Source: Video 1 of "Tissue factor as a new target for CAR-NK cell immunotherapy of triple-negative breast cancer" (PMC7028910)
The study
The author engineers a human natural killer cell line (NK92MI, also given the Fc receptor CD16) to carry a chimeric antigen receptor (CAR1) that uses human factor VII light chain to recognise tissue factor, a surface protein on triple-negative breast cancer cells, and tests these cells against such cancer cells in culture and in mice.

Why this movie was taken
It is a live co-culture of CAR1-NK cells with cancer cells, probably human MDA-MB-231 (from the order in the text; a mouse line, 4T1, was also filmed). Whether the CAR is the monomer or dimer form is not stated. About 1,000 cancer cells per well were grown overnight, then NK cells were added at 10:1. The NK cells' lentiviral vector also encodes GFP (green); no other marker is described. Single panel, grey transmitted-light image with green overlay, IncuCyte, one image every 2 h, printed clock day 0, 0:00 to day 3, 4:00. Scale bar 300 µm; field 1.70 x 1.27 mm.

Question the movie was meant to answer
What happens to the cancer cells and the NK cells over about three days together?

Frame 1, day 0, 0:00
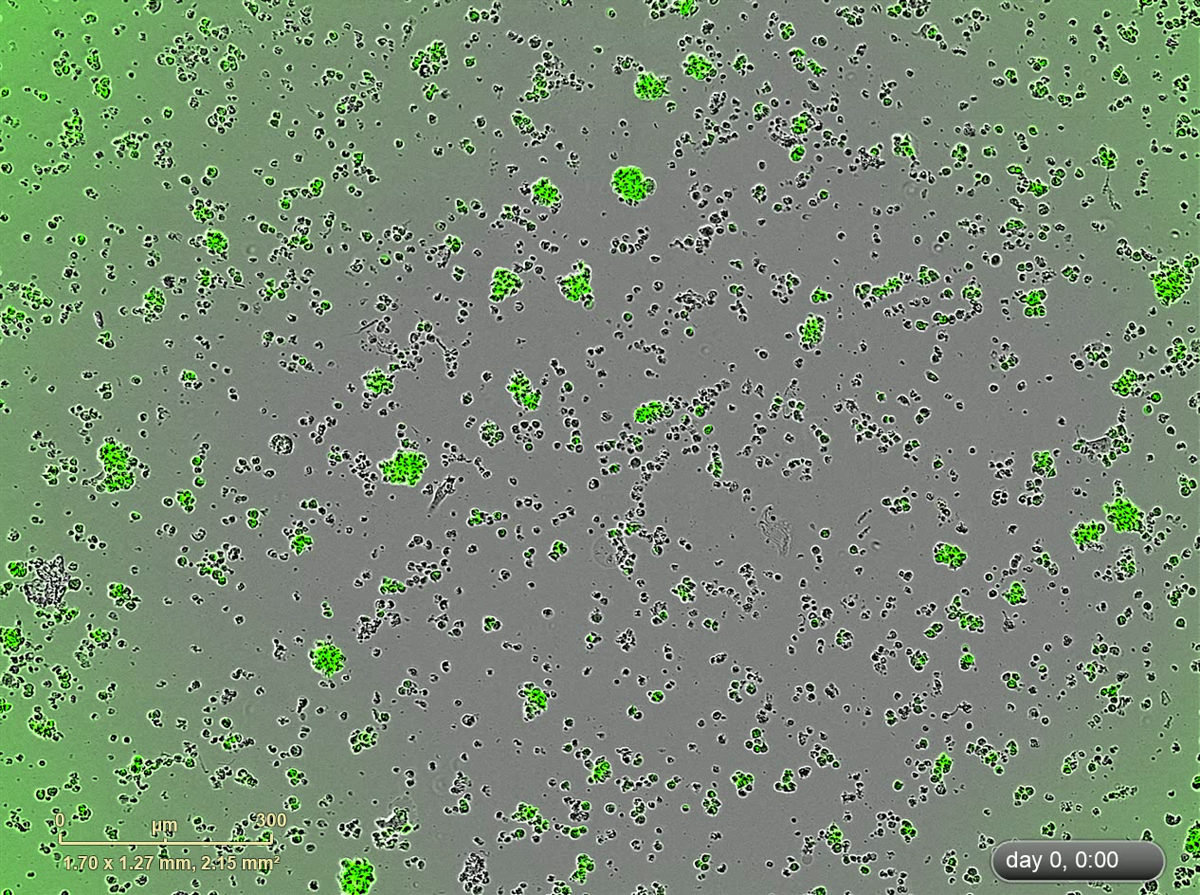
Two human cell populations share this well: adherent breast cancer cells, probably MDA-MB-231, and CAR1-NK cells added at ten to one. The cancer cells are known to display tissue factor, which the factor VII light chain on the CAR binds. In NK cells generally, such binding builds a synapse through which perforin and granzymes are released, and the target dies by apoptosis or lysis within hours. NK92MI cells also make their own IL-2, so they can survive and divide without added cytokine. The experiment asks whether the NK cells clear their targets before these regrow, and whether they persist and expand afterwards.

At the start, NK cells dominate as small, round, loosely settled cells, singly or in clumps, as NK-92 lines normally grow. GFP is bright in the compact clumps and weak or undetectable in many single cells, so vector expression probably varies, though stacked cells also add up their signal; the haze along one side is background. The cancer cells are the sparse, larger, flat or spindle-shaped GFP-negative cells, several already touched by NK cells. Contact alone does not show killing. Dark, granular GFP-negative clumps may be dying cells or debris, but one frame cannot tell which cells they came from.

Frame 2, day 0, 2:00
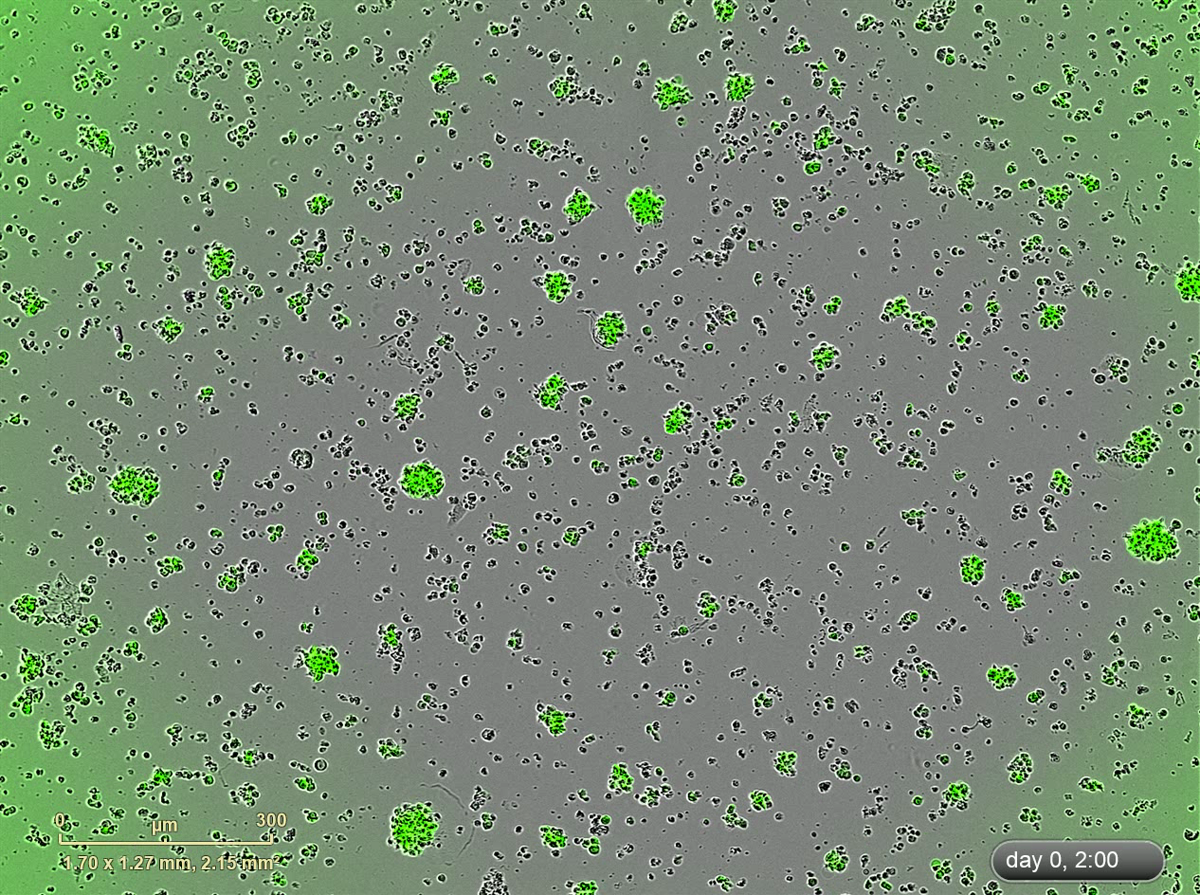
The NK cells are gathering into larger groups, probably because motile NK-92-type cells adhere when they meet, helped by passive drifting while they settle. Several GFP-bright clumps have become rounder, and two neighbours near one edge now appear as a single large cluster. Two hours is too short for division to explain this, and brighter, bigger clumps mostly reflect more cells packed together.

Contact with the cancer cells continues. A thin, curved GFP-negative cell, probably a cancer cell, now bends around one NK clump, and other NK cells sit on or beside spindle-shaped cells. This would allow the CAR to engage tissue factor, but no synapse or granule release can be seen here. One flat, faintly outlined cell is no longer recognisable near its earlier place, and a spindle cell beside a large clump looks fainter. These could be early killing, detachment or movement; the two-hour gap hides which. Other cancer cells remain, so clearance has not been shown.

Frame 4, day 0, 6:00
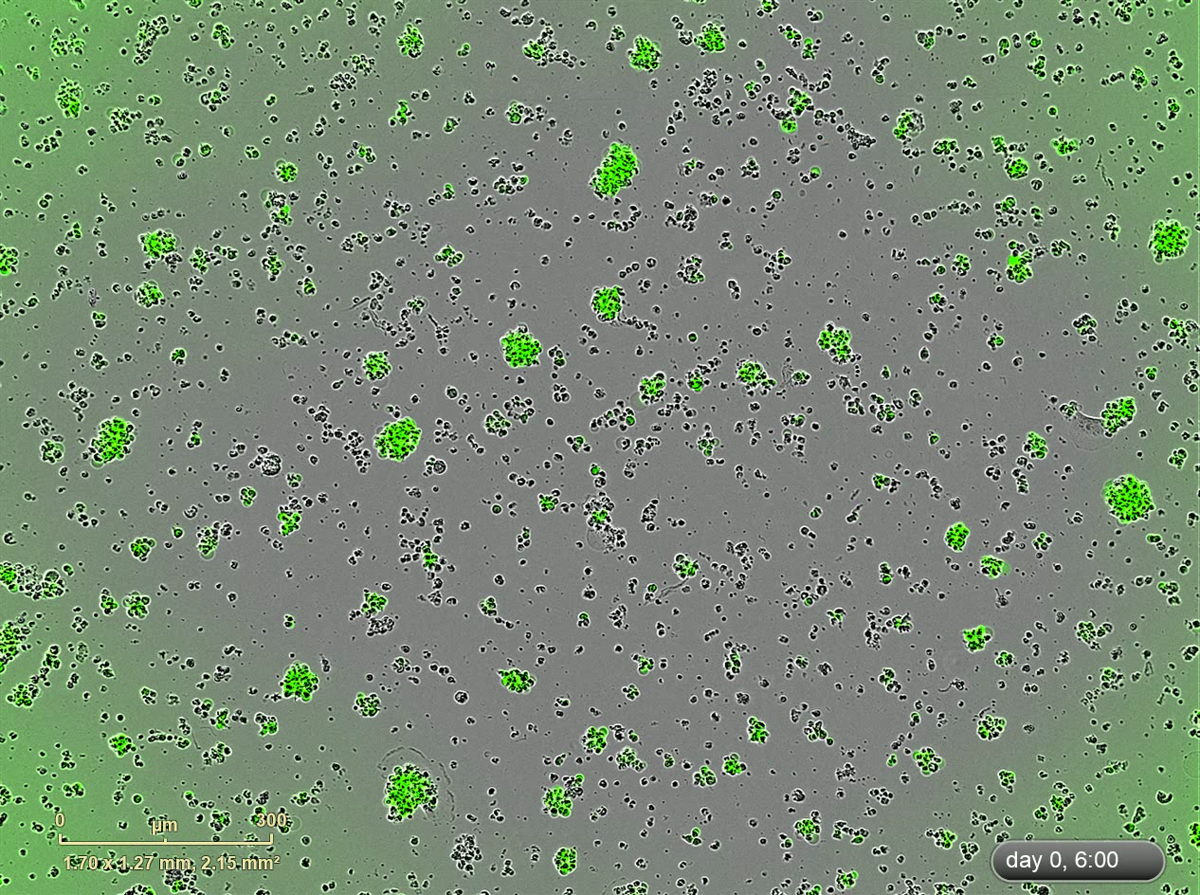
The NK clumps are growing by fusion, while the cancer cells they touch respond unevenly. Two bright neighbours join into one elongated clump by 4:00, and a second pair closes in and becomes a single rounder clump by 6:00. NK-NK adhesion, with some drift, explains this better than division.

The curved cell hugging one clump stays attached. Processes stick out from opposite sides of that clump at 4:00 and one remains at 6:00, so the cell has probably slipped underneath and is alive. A spindle cell below another clump is still stretched at 4:00, but by 6:00 it is probably the smooth, bright-rimmed ball with NK cells against it. It could be rounding under attack or entering mitosis, when adherent cells also round up. The flat, star-shaped patch near one edge gives way to packed NK cells, which may have killed it or only covered it. A pale, rounded outline beside one NK group has been there since 0:00, so it is more likely a thin spread edge than a swelling membrane. A broad, flat cell still touches one clump. No death is clear yet. One smooth, GFP-bright ball at 4:00, gone by 6:00, may have been a swollen NK cell.

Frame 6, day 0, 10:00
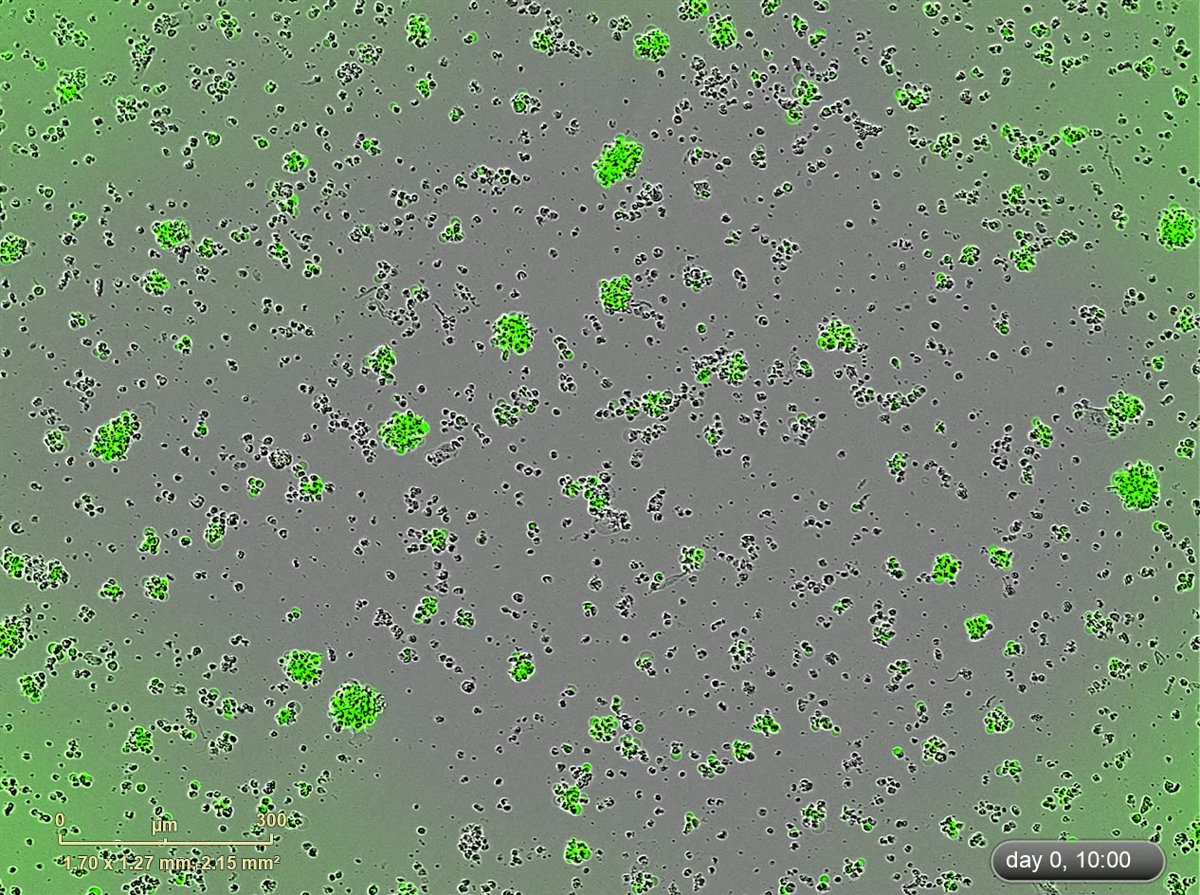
Most of the cancer cells I can follow are withstanding contact, and the best candidate for injury is changing slowly. The cell with the pale, rounded edge beside one NK group becomes more granular by 10:00, but its smooth outline is still there, so sublethal damage, retraction or early death would all fit. The spindle cell that had become a ball appears spread and elongated again at 10:00, still with NK cells on it, so its rounding was probably not death. It was either mitosis, whose daughters I cannot resolve, or a brief retraction or injury that it survived. The clump over the curved cell still has a thin process that changes shape, and the broad, flat cell keeps its spread edge. Another thin streak with NK cells against it has not changed since 2:00, so it could be a resting cell or a remnant.

One large NK clump travelled over 100 µm, much farther than its neighbours. A thin, arc-shaped edge partly ringed it at 6:00 and lay ahead of it at 8:00; by 10:00 only a small fringe is left, on the opposite side. A broad, crawling cell, probably a cancer cell, may have carried the clump and then drawn in, but drift is also possible. Elsewhere NK groups regroup modestly, with no clear sign of expansion.

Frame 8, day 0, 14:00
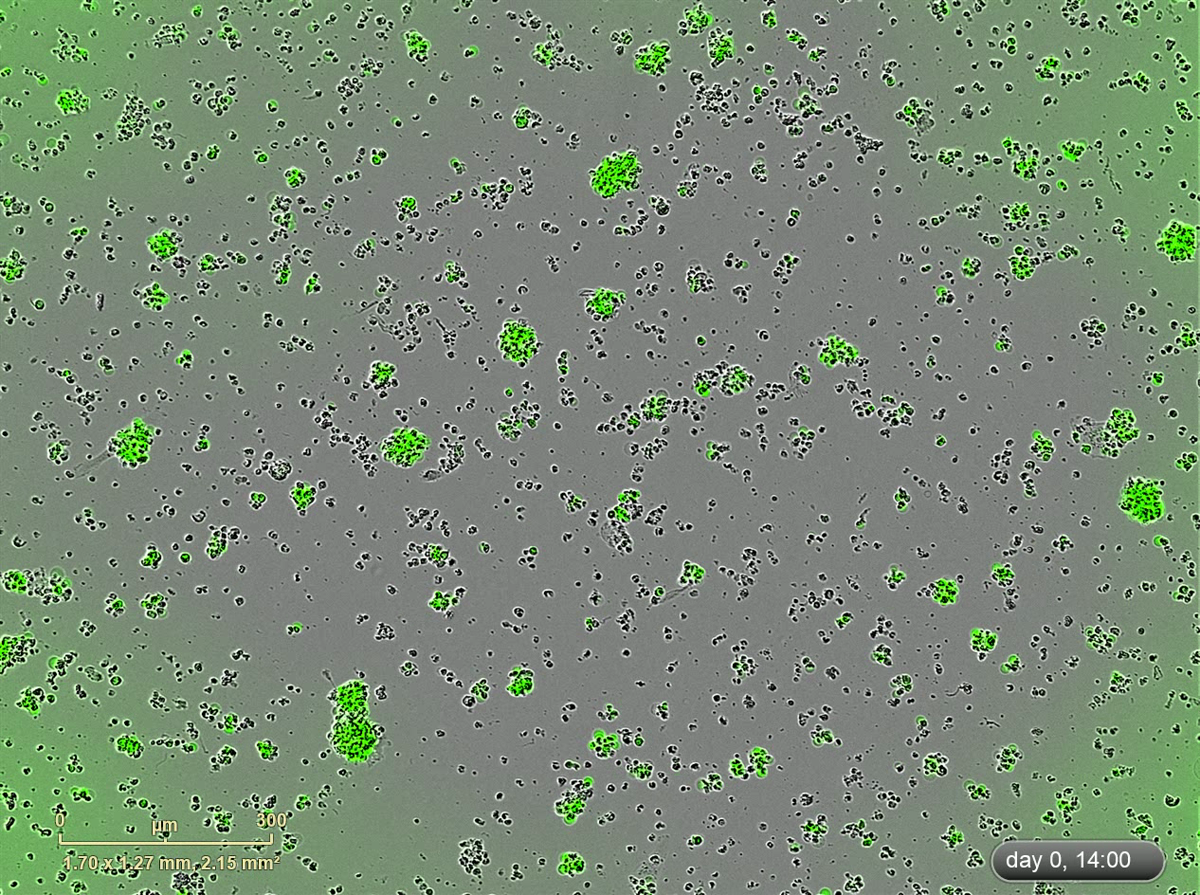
The NK clumps keep consolidating, and several cancer cells beside them are still spread and moving. Two large GFP-bright clumps meet by 12:00 and form a dumbbell by 14:00. At 12:00 a broad, ruffled GFP-negative sheet lies against both. By 14:00 it has shrunk to a thin fringe on one clump, while a pointed process projects from the other. A cancer cell attached to both may have pulled them together as it contracted, with NK-NK adhesion then holding them. The sheet's loss could be retraction, movement under the clump, or killing.

Another clump has thin streaks trailing from one side by 12:00, clearer at 14:00, opposite the faint arc seen at 10:00. This resembles a migrating cell's retraction tail, and supports the idea that cancer cells carry NK clumps.

The broad, flat cell pulls in its edge by 12:00 and has spread again by 14:00, so it is probably alive. The spindle cell that rounded up earlier also keeps a flat, spread body. In contrast, the cell with the pale, rounded edge has lost most of that edge and draws into a rounder, granular body with NK cells on it. This is so far the best candidate for a death, though no marker confirms it. NK expansion is still not evident.

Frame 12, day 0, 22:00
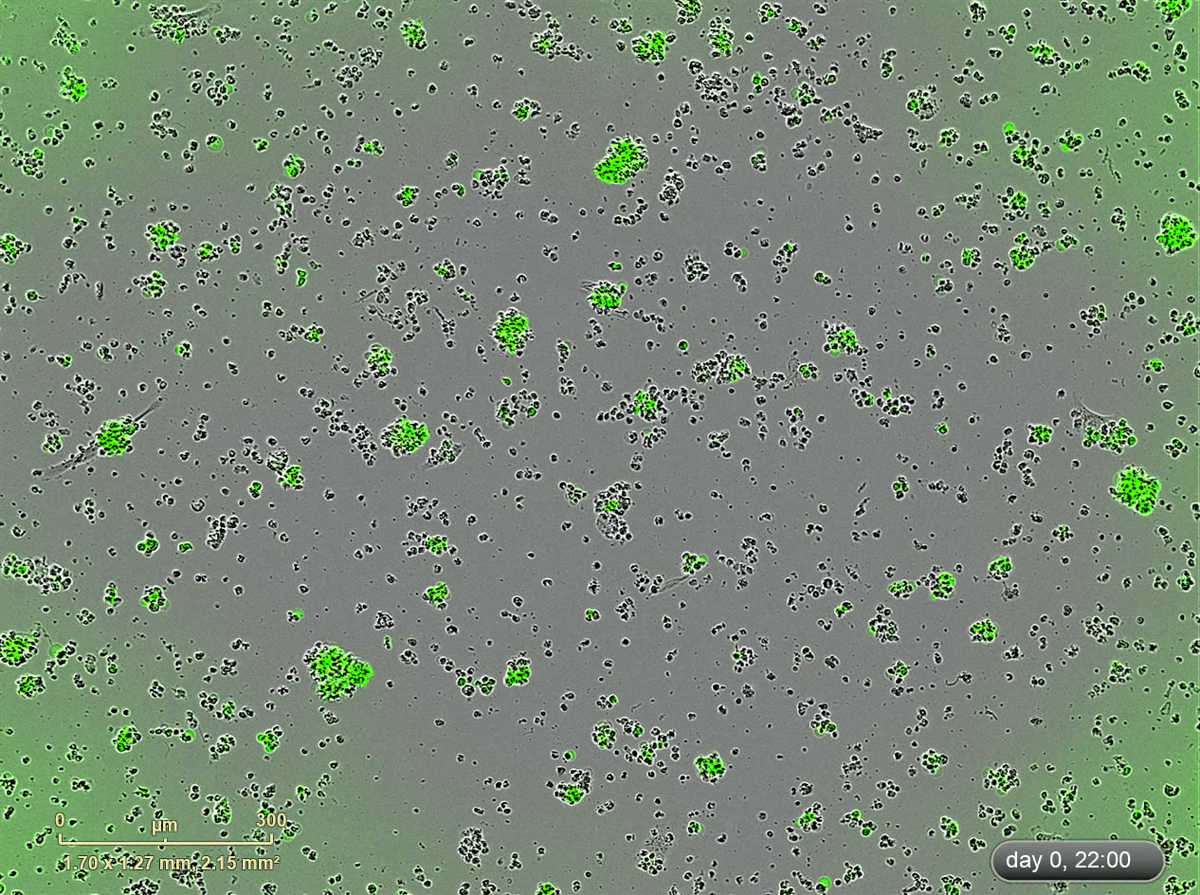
At least one cancer cell is still alive after 22 hours under a large load of NK cells. The streaks behind one clump thicken into a long process by 16:00. A second process appears on the opposite side at 18:00, and by 20:00 a spindle-shaped cell roughly 200 µm long seems to pass beneath the clump. This supports a cancer cell carrying the NK cells, but corrects my retraction-tail reading: the cell is extending at both ends, which needs working adhesion and cytoskeleton. Its CAR contacts may be too few or ineffective, or NK cells in the upper layers may not reach it. By 22:00 one process looks rougher, possibly early injury.

The fused NK clump swings about a quarter turn between 18:00 and 20:00, then compacts. Its ruffled fringe is no longer visible, so traction and then release by an attached cancer cell is plausible, but death is unproven.

The broad, flat cell also remains spread. A few smooth, GFP-bright balloons probably mark swollen, failing NK cells, and NK expansion is still not evident.

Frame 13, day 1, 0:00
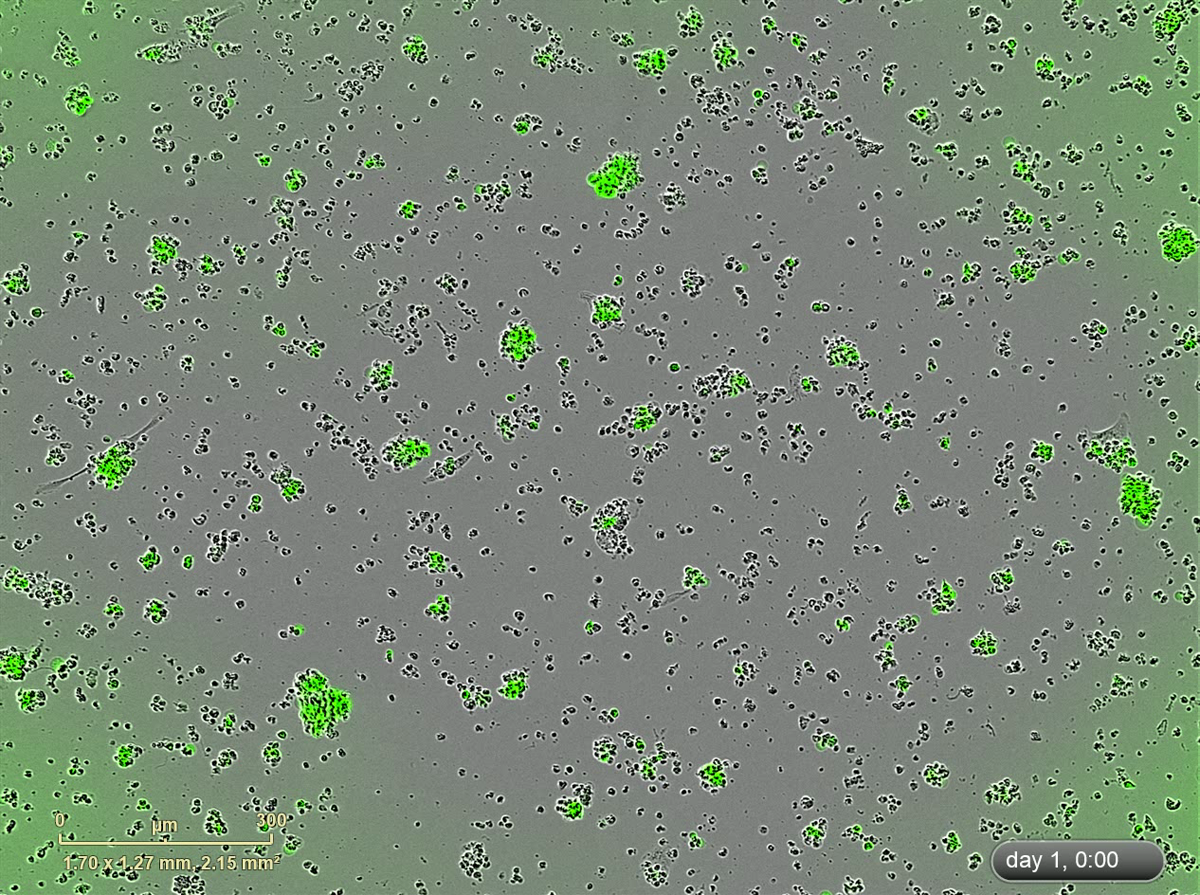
One day in, NK contact has still not cleared the spread cancer cells. The spindle cell beneath the GFP-bright clump keeps both long processes, the upper one fully stretched and the lower one now a cleaner taper. The roughness I took for possible early injury has therefore not progressed, and the cell probably still has working adhesions and cytoskeleton. A second spindle cell nearby also stays elongated with several NK cells on it, and a fan-shaped, probably cancer, cell near the far edge remains spread against its NK group. CAR engagement may be failing to trigger enough killing in these cells, perhaps through low tissue factor, weak NK cells or resistance, but the movie cannot separate these.

The large fused NK clump turns again and changes outline without clearly enlarging. No attached cancer cell is visible this time, so drift or NK rearrangement could explain it, which weakens my traction idea. Smooth, GFP-bright bulges on another clump may be swollen NK cells. NK expansion is still not evident.

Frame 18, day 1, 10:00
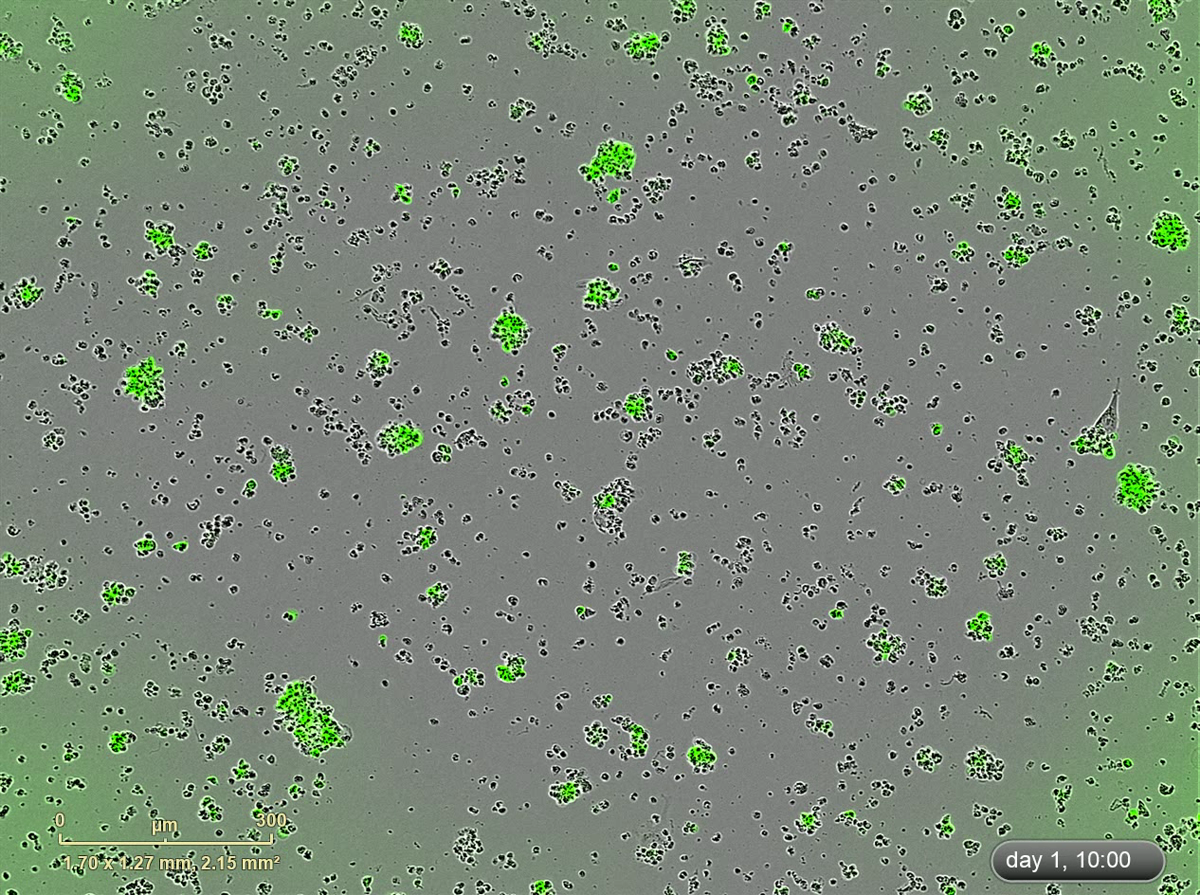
Two cancer cells lose their stretched shape under NK contact, while others keep reshaping, so retraction and death remain hard to separate. The spindle cell beneath the GFP-bright clump first broadens its upper process at 2:00 and the clump shifts that way, roughly 100 µm in all, which supports the idea that it carries the NK cells. The leading process is nearly gone by 4:00. The rear one stays long at 6:00, shortens by 8:00 and is absent at 10:00. Rear retraction by a migrating cell would explain the tail's loss, but with no process left at either end the cell may have rounded up or been killed under the clump.

The second spindle cell shortens from 4:00, and by 10:00 a small group of NK cells lies apart from a short, granular GFP-negative body, probably this cell contracted. The fan-shaped cell instead draws out into a long, pointed process, so it is probably alive and still adherent. Another GFP-bright clump, the one over the curved cell from the first day, keeps thin processes that lengthen and shorten, as a living cell beneath it would make. At 8:00 a thin, arc-shaped edge sweeps out from under the large fused clump and is mostly drawn in by 10:00, so a spread cell is probably hidden there too. The clump does not clearly enlarge, so expansion remains unproven.

